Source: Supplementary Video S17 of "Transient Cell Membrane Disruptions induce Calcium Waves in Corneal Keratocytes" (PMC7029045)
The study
The authors use a multiphoton laser to make a small, transient tear in the plasma membrane of one cultured human or mouse corneal stromal cell, or of one keratocyte in human corneal tissue, and image calcium under different media and drugs.

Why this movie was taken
It is one of a set testing drugs on primary human corneal stromal cells. These cells are in DMEM with AMG 9810 (10 µM, 30 min), a selective antagonist of the TRPV1 channel; the comparison is DMEM alone. Green is the calcium indicator dye Cal-520-AM (brighter when calcium rises). The red circle marks the laser target on the source cell: a region 9 µm across, hit with a single full-power 820 nm pulse. Single panel, 20x objective, one scan per second, 50 scans (about 50 s). No clock or scale bar is visible in the frames supplied, and the exact moment of the pulse is not stated.

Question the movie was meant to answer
With TRPV1 blocked, does calcium change in the targeted cell or in other cells after the laser pulse, and if so where and when?

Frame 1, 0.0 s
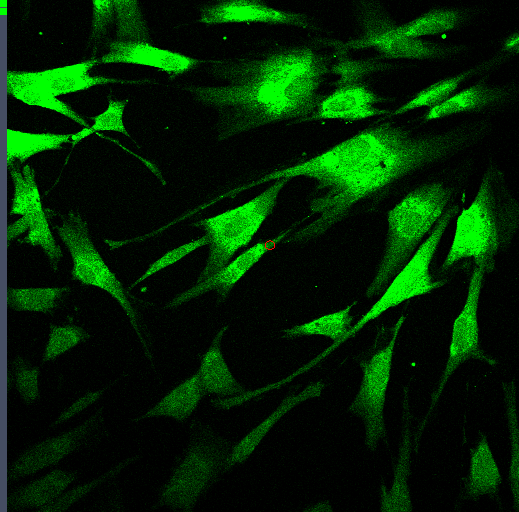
These human corneal stromal cells are sparse in culture and have taken a spindle or stellate, fibroblast-like form, extending long thin processes that cross or approach those of their neighbours. A resting cell keeps cytosolic calcium near 100 nM, against roughly 1.8 mM in DMEM, by pumping it out across the plasma membrane and into the ER. A tear would let calcium run down that gradient, and the rise can trigger membrane resealing. In other cell types, store release amplifies the entry, and ATP leaking from the wound or signals through gap junctions can carry it to neighbours. AMG 9810 blocks TRPV1, a calcium-permeable cation channel, so the experiment asks how much response survives without it, in the wounded cell and beyond.

The culture looks to be at its pre-wound baseline. The target lies where a slender cell's body tapers into a process pointing toward a large, spread neighbour, and neither cell shows a local calcium hotspot there or visible damage. Cal-520 is already uneven between cells, with several near the edges of the field very bright; dye loading and cell thickness probably explain much of this, so each cell must be judged against its own starting level. One frame cannot exclude ongoing spontaneous calcium activity.

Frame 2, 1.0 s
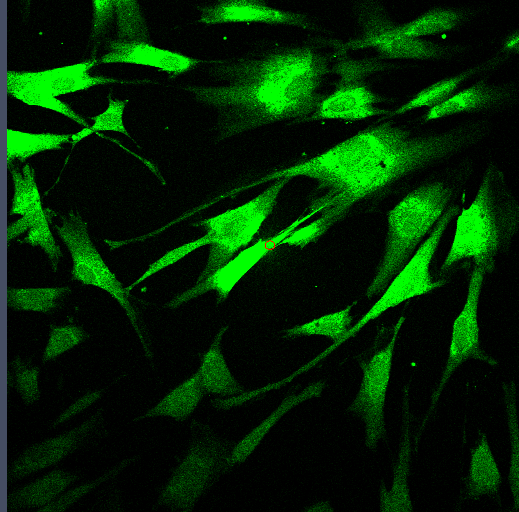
The pulse has now struck, and the targeted cell is flooding with calcium even with TRPV1 blocked. Cal-520 saturates through its body, hiding the nucleus, and brightens along the process beyond the target, while its far tail remains dim. A faint haze of Cal-520 also appears in the medium on both sides of the target, strongest at the wound and fading within about 40 µm, so dye is probably escaping through the tear as calcium pours in. Using the 9 µm target as a ruler, the rise reaches roughly 60 µm into the body within about a second, farther than buffered calcium normally diffuses in that time. Store release may be amplifying it, though a very large influx could also saturate the dye.

The signal is not confined to one cell. A patch at the large spread neighbour's edge, beside the targeted process, flares while its perinuclear region stays near baseline, and the adjoining polygonal cell brightens on the side facing the source. A slender cell or process abutting the polygonal cell's far side also brightens by roughly a third along most of its length. Local onsets fit a signal crossing at close range, such as leaked ATP or gap-junction transfer, but the pulse may also have hit the neighbour's thin edge. Distant cells change little or not at all.

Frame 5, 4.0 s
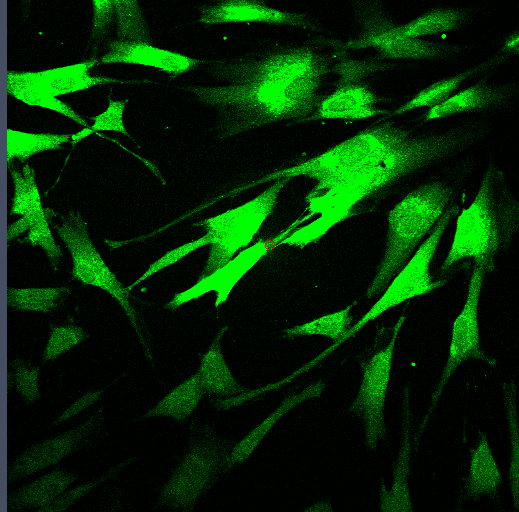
The wound signal has become a calcium wave inside the large spread neighbour, so spread to another cell does not need TRPV1, assuming the block is complete. From the first patch, the rise advances toward the nucleus at roughly 20 µm/s without visibly weakening. That favours regenerative ER release, probably through IP3 receptors, over simple diffusion. A second focus brightens at 2 s, where the source's process meets this neighbour, and merges with the first by 3–4 s. It lies about 60 µm from the target, which makes direct laser damage there less likely, but leaked ATP and gap-junction transfer both still fit.

In the source cell, calcium advances into the formerly dim tail between 3 and 4 s, saturating its base but not yet its tip. The process beyond the wound loses about a third of its signal while the haze of dye in the medium persists around the target, so dye leaking from an open tear probably contributes, alongside any calcium clearance. The polygonal cell brightens further, mostly on its wound-facing side, while the slender cell beside it holds its early rise and distant cells show no clear response.

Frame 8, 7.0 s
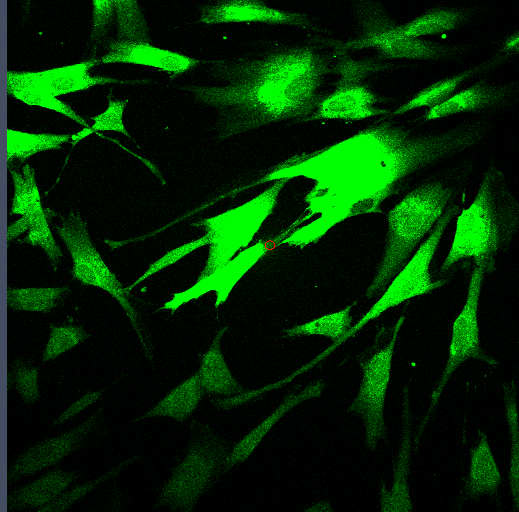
Calcium release has now swept through the large neighbour's cell body and is entering its long process. Cal-520 saturates around the nucleus by 5–6 s and then hides the nuclear outline, so calcium is probably entering the nucleus through its pores as well. From 5 to 7 s the front turns into the base of the process and advances at about 20 µm/s, much as before. The process ahead of it, and the thin lamella on the cell's far side, stay dim. Steady speed far from the contact zone strengthens the case for ER release relaying itself, probably through IP3 receptors, rather than calcium diffusing from the wound.

The polygonal cell responds differently: its signal climbs gradually and fills most of the body by 7 s, perhaps because it receives a weaker or slower stimulus. The source body stays saturated to its tail tip, so clearance has not overtaken its calcium load, while its process beyond the wound remains dim. Cells farther away still show no clear response.

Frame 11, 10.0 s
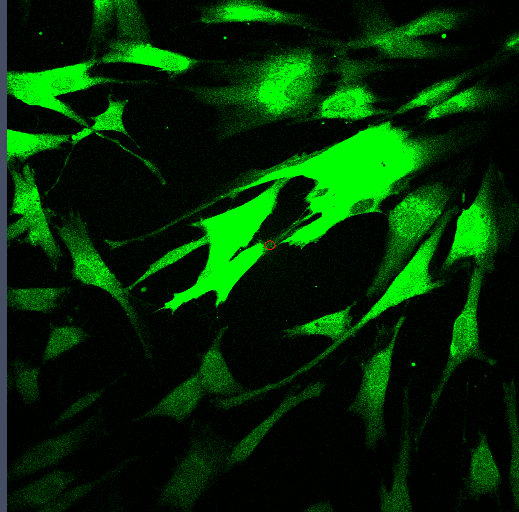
The calcium wave is now spreading outward from the large neighbour's body in two directions at different speeds. In the long process the front advances about 40–50 µm, or roughly 15 µm/s, leaving the distal tip near baseline. On the far side, strong Cal-520 signal pushes only about 20 µm into the lamella, with a graded edge. ER may be sparser there, slowing the relay, although a thin lamella also holds less dye, so its real calcium front could lie farther ahead.

The polygonal cell's gradual climb becomes a full response: its body saturates by 9–10 s and its upper arm brightens. Such a delayed but large rise suggests that a weak initial stimulus eventually recruited its own store release, probably through IP3 receptors, though continuing entry from outside is possible.

The source body stays saturated, which would hide any early decline. The haze of dye around its wound has fallen to about half its strength at 1 s, so dye efflux is slowing, either because the tear is closing or because the process near it has emptied. More distant cells still show no change beyond frame-to-frame fluctuation, so the strong response remains confined to the source and its closest neighbours.

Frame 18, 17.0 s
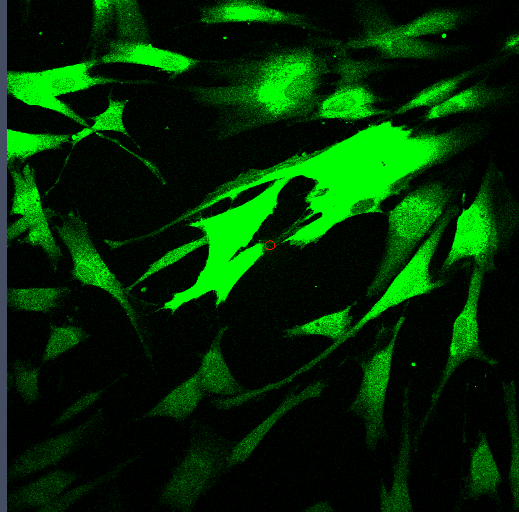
The calcium response has shifted from fast waves to a sustained high plateau whose edges creep outward within the same cells. In the large neighbour's far lamella, the saturated Cal-520 edge moves only about 20 µm in 7 s, roughly 3 µm/s, with a graded margin. The front in its long process also keeps moving but slows to about 5 µm/s, gaining another 30 µm or so while the distal tip stays near baseline. Both are several times slower than the wave through the body and compatible with buffered calcium diffusing into thin cytoplasm, with little ER relay or with effective pumping along the way.

The polygonal cell's upper arm now fills more completely. The main bodies remain saturated, so clearance has not visibly overtaken entry or store release, although partial decline would be hidden. The large neighbour's edge nearest the wound, the first part to flare, is already dimming a little at its margin. The haze of dye at the source's wound continues to fade, to roughly a third of its level at 1 s. That suggests efflux is falling, by resealing or by local loss of dye, and the two cannot be separated here. More distant cells still show no convincing rise, suggesting that the intercellular signal is short-ranged or has not yet reached threshold.

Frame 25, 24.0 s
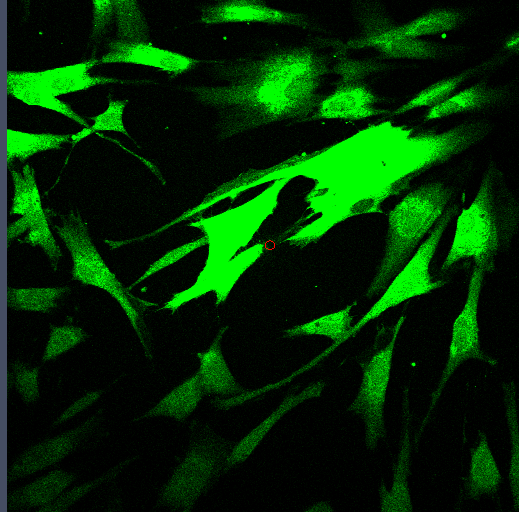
The wound signal is beginning to recruit a second ring of cells. The spindle cell next to the source's tail responds first in a side branch that reaches toward the tail tip, from about 19 s, then along its near process by 22–24 s. By 23–24 s a small focus also appears on the wound-facing shoulder of the cell below the source, roughly 120 µm from the target. Across the open gap, the small cell about 90 µm away brightens by roughly a tenth from 19 to 23 s, and a thin, faintly loaded cell beyond it flashes at its tips at 20 s and fades over the next few seconds.

A delay of about 20 s is compatible with a diffusing messenger such as leaked ATP reaching threshold. The spindle cell's onset beside the tail would also fit a signal crossing at a close contact, whereas the lower cell's focus lies away from its nearest process tip, which weakly favours diffusion. Spontaneous activity cannot be excluded for the smallest rises.

The front in the large neighbour's process creeps about 15 µm farther, and its lamella front barely moves. The source's tail and thin wound-side margin begin to drop below saturation, the first sign that its signal is falling. The polygonal cell and the thick centres stay saturated.

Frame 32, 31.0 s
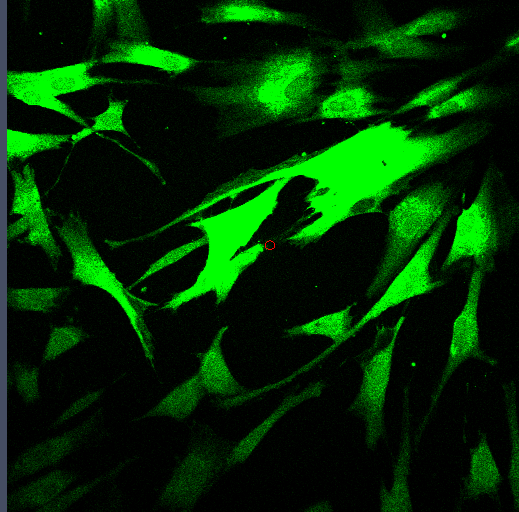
The second ring is now responding in earnest, which makes spontaneous flicker a less likely explanation for the small rises at 19–24 s. In the cell below the source, calcium spreads from the shoulder focus through the upper body, peaks near 26 s, then falls by 28–31 s while its upper process stays somewhat brighter. The thin cell across the gap fires again more strongly, its tips reaching over three times baseline by 28 s and then fading. Such brief, self-limited rises suggest modest store release, probably through IP3 receptors, followed by pumping back into the ER or out of the cell. The spindle cell instead builds a longer response: its process nears saturation by 28 s and brightens to the tip, and the rise then travels on into the body, which is still brightening at 31 s.

The source continues to lose signal, most clearly in its tail and along the outer margin of its body, and the haze of dye at its wound has nearly gone. Resealing followed by calcium clearance would explain both, but so would exhaustion of leakable dye. The large neighbour's lamella front begins to draw back slightly. The polygonal cell and the large neighbour's body remain saturated, so their calcium load persists.

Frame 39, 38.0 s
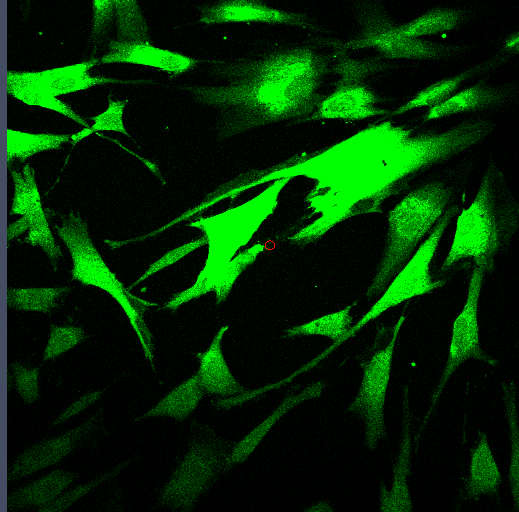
Recovery is gaining on calcium supply in the earliest responders, while the second ring remains active. The source's nuclear region, which lies just behind the wound, drops out of saturation and its internal texture returns by 36–38 s; its tail fades too. The saturated mass beside it belongs largely to the overlapping polygonal cell. The large neighbour's creeping lamella front has reversed: saturated Cal-520 retreats roughly 10 µm toward the body, and its wound-facing fringe weakens. Thin cytoplasm has much membrane per unit volume, so plasma-membrane pumps probably clear it first, while SERCA refills the ER. Fading in both cells makes dye leakage from the wound a less complete explanation.

The cell below the source reaches a trough near 34 s and then brightens again, once more from its shoulder, so it is entering a second calcium rise. Refilled stores releasing again under a continuing messenger signal would explain this. In the spindle cell the rise peaks in the body at 36–38 s while its process begins a slow decline. Across the gap, one edge of a brightly loaded cell about 150 µm from the target rises from 33 to 36 s and stays up, a possible late, local response; its nearly saturated body could hide more.

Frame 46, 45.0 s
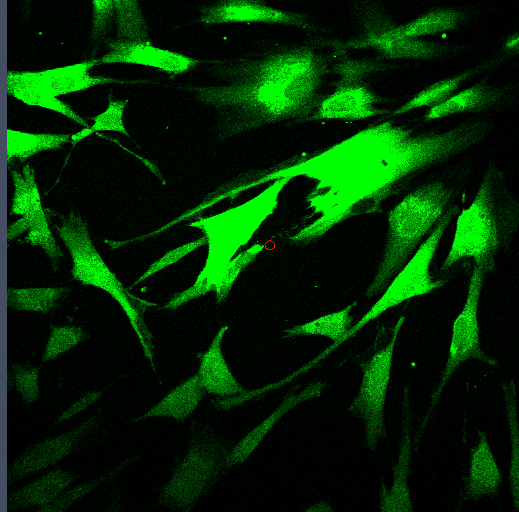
The second ring is oscillating while the first responders clear. The cell below the source completes a second calcium rise, peaking at 40–41 s at about the same height as its first and then falling. The interval of about 14 s between peaks suggests repeated cycles of store release and SERCA refilling, probably through IP3 receptors. The cell touching its lower side brightens by about a third in its far part from 38 to 41 s and stays up. This looks like onward spread to a third ring, though contact and a diffusing messenger both fit. The spindle cell's process and body now decline together, and the edge of the bright cell across the gap begins to fall back.

In the large neighbour, the saturated Cal-520 edge in the far lamella retreats roughly another 10 µm, and the wound-facing fringe and lower lobe grow dimmer and more textured. This gradual retreat fits plasma-membrane pumps and SERCA slowly outpacing residual entry or store release. The source fades faster, and from about 39 s its nuclear region is dimmer than before the wound. Calcium is unlikely to have fallen below rest, so the cell has probably lost dye through the tear. The polygonal cell and the large neighbour's centre remain saturated, so their recovery cannot be timed.

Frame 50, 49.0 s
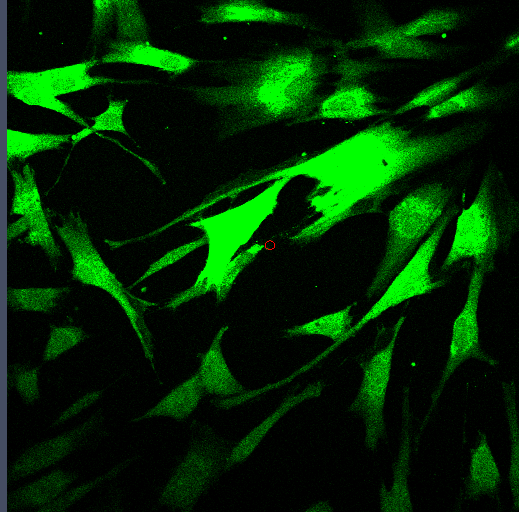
Recovery is still incomplete when the recording ends. The large neighbour's saturated Cal-520 edge in the far lamella retreats roughly another 5 µm, and its wound-facing fringe becomes dimmer and more textured, consistent with continued pumping by the plasma membrane and SERCA. Its centre and most of the polygonal cell remain saturated. The spindle cell and the cell below the source both decline toward baseline without reaching it. A dim cell about 260 µm from the target starts to brighten in the last few seconds, too late and too far away to assign to the wound.

The source has dimmed along its whole body, and its nuclear region holds little more than half its pre-wound signal, while undisturbed cells keep theirs. That points to dye loss rather than bleaching, possibly with some thinning. Beyond the target only faint, beaded traces of its process remain, which may have been severed or emptied. The dye haze has gone, and the stump still holds dye, which is compatible with resealing after a period of leakage; a slow continuing leak too faint to see is not excluded.

Assuming the block is complete, TRPV1 is dispensable for the calcium rise in the source, the neighbour's wave and the delayed second ring. Whether AMG 9810 reduces their size or reach requires replicated comparison with DMEM alone.

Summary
Stromal cells hold cytosolic calcium low, so a membrane tear should let it flood in, and store release and intercellular messengers can extend the signal. By 1 s the source body saturates, dye hazes the medium at the wound, a patch flares in the large neighbour's adjacent edge, and the polygonal cell and a slender cell beside it brighten. A wave crosses the large neighbour at about 20 µm/s, probably relayed by ER release, then slows in its lamella and long process, stopping by about 24 s. The polygonal cell fills gradually and saturates by 9–10 s. From 19–24 s a second ring responds. The spindle cell rises from the branch beside the source's tail and stays elevated; the cell below the source peaks near 26 s and again at 40–41 s; a thin cell across the gap flashes at 20 and 26–28 s. The source fades from about 20 s, ending dimmer than before the wound, which suggests dye loss. The neighbour's lamella front retreats as pumps presumably outpace supply. At 49 s the polygonal cell and the neighbour's centre remain saturated, so recovery is incomplete and resealing unproven.

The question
Yes. With AMG 9810 present, calcium rises in the targeted cell and in several others. The source and the large neighbour's edge respond by 1 s and the neighbour's body by 5–6 s. The polygonal cell starts at 1 s and saturates at 9–10 s; the slender cell steps up by 1 s. The spindle cell, lower cell and thin cell respond from 19–24 s, with a small rise in the small cell across the gap. From 33–41 s, the edge of a bright cell about 150 µm away and the cell touching the lower cell brighten modestly. Most other cells stay near baseline.

The movie answers whether, where and when clearly, though saturation hides true amplitudes and the pulse may have clipped the neighbour. It only partly addresses TRPV1's role. In the study's single DMEM-alone example, the source and adjacent cells also respond within seconds and another cell only after about 40 s, so this field shows no obvious loss of spread. Block is not verified, and any reduction in size, speed or reach requires replicates.

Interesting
1. Second-ring cells respond in different ways. The spindle cell's rise starts beside the source's tail and lasts, while the lower cell, with no obvious contact with the source, pulses twice about 14 s apart, and the thin cell across the gap flashes twice. In astrocytes, lasting nearby rises spread through gap junctions and brief distal ones through extracellular ATP [PMC5640625]; the same split is possible here. Confidence is high for the patterns, low for the cause. Replicated apyrase, P2 receptor and gap-junction blocker tests, with ER imaging for the pulses, would separate routes.

2. The large neighbour's wave slows from about 20 to 5 µm/s in its long process and stalls by about 24 s, with the tip near baseline through 49 s. Sparse ER or strong pumping could confine calcium there. The stall is fairly certain, its cause is not. ER imaging, a lower-affinity indicator and local IP3 uncaging would test it.

3. The source appears to lose dye. A haze surrounds the wound at 1 s, halves by about 10 s and nearly vanishes by 31 s, and the cell's nuclear region ends at little more than half its starting signal. In other wounded cells, lasting dye loss marks failed resealing and a brief dip marks success [PMC5769656], but here saturation hid the early course and falling calcium also dims Cal-520. Dye loss is fairly likely, sealing uncertain. A calcium-insensitive cytosolic dye and FM dye entry would time closure.

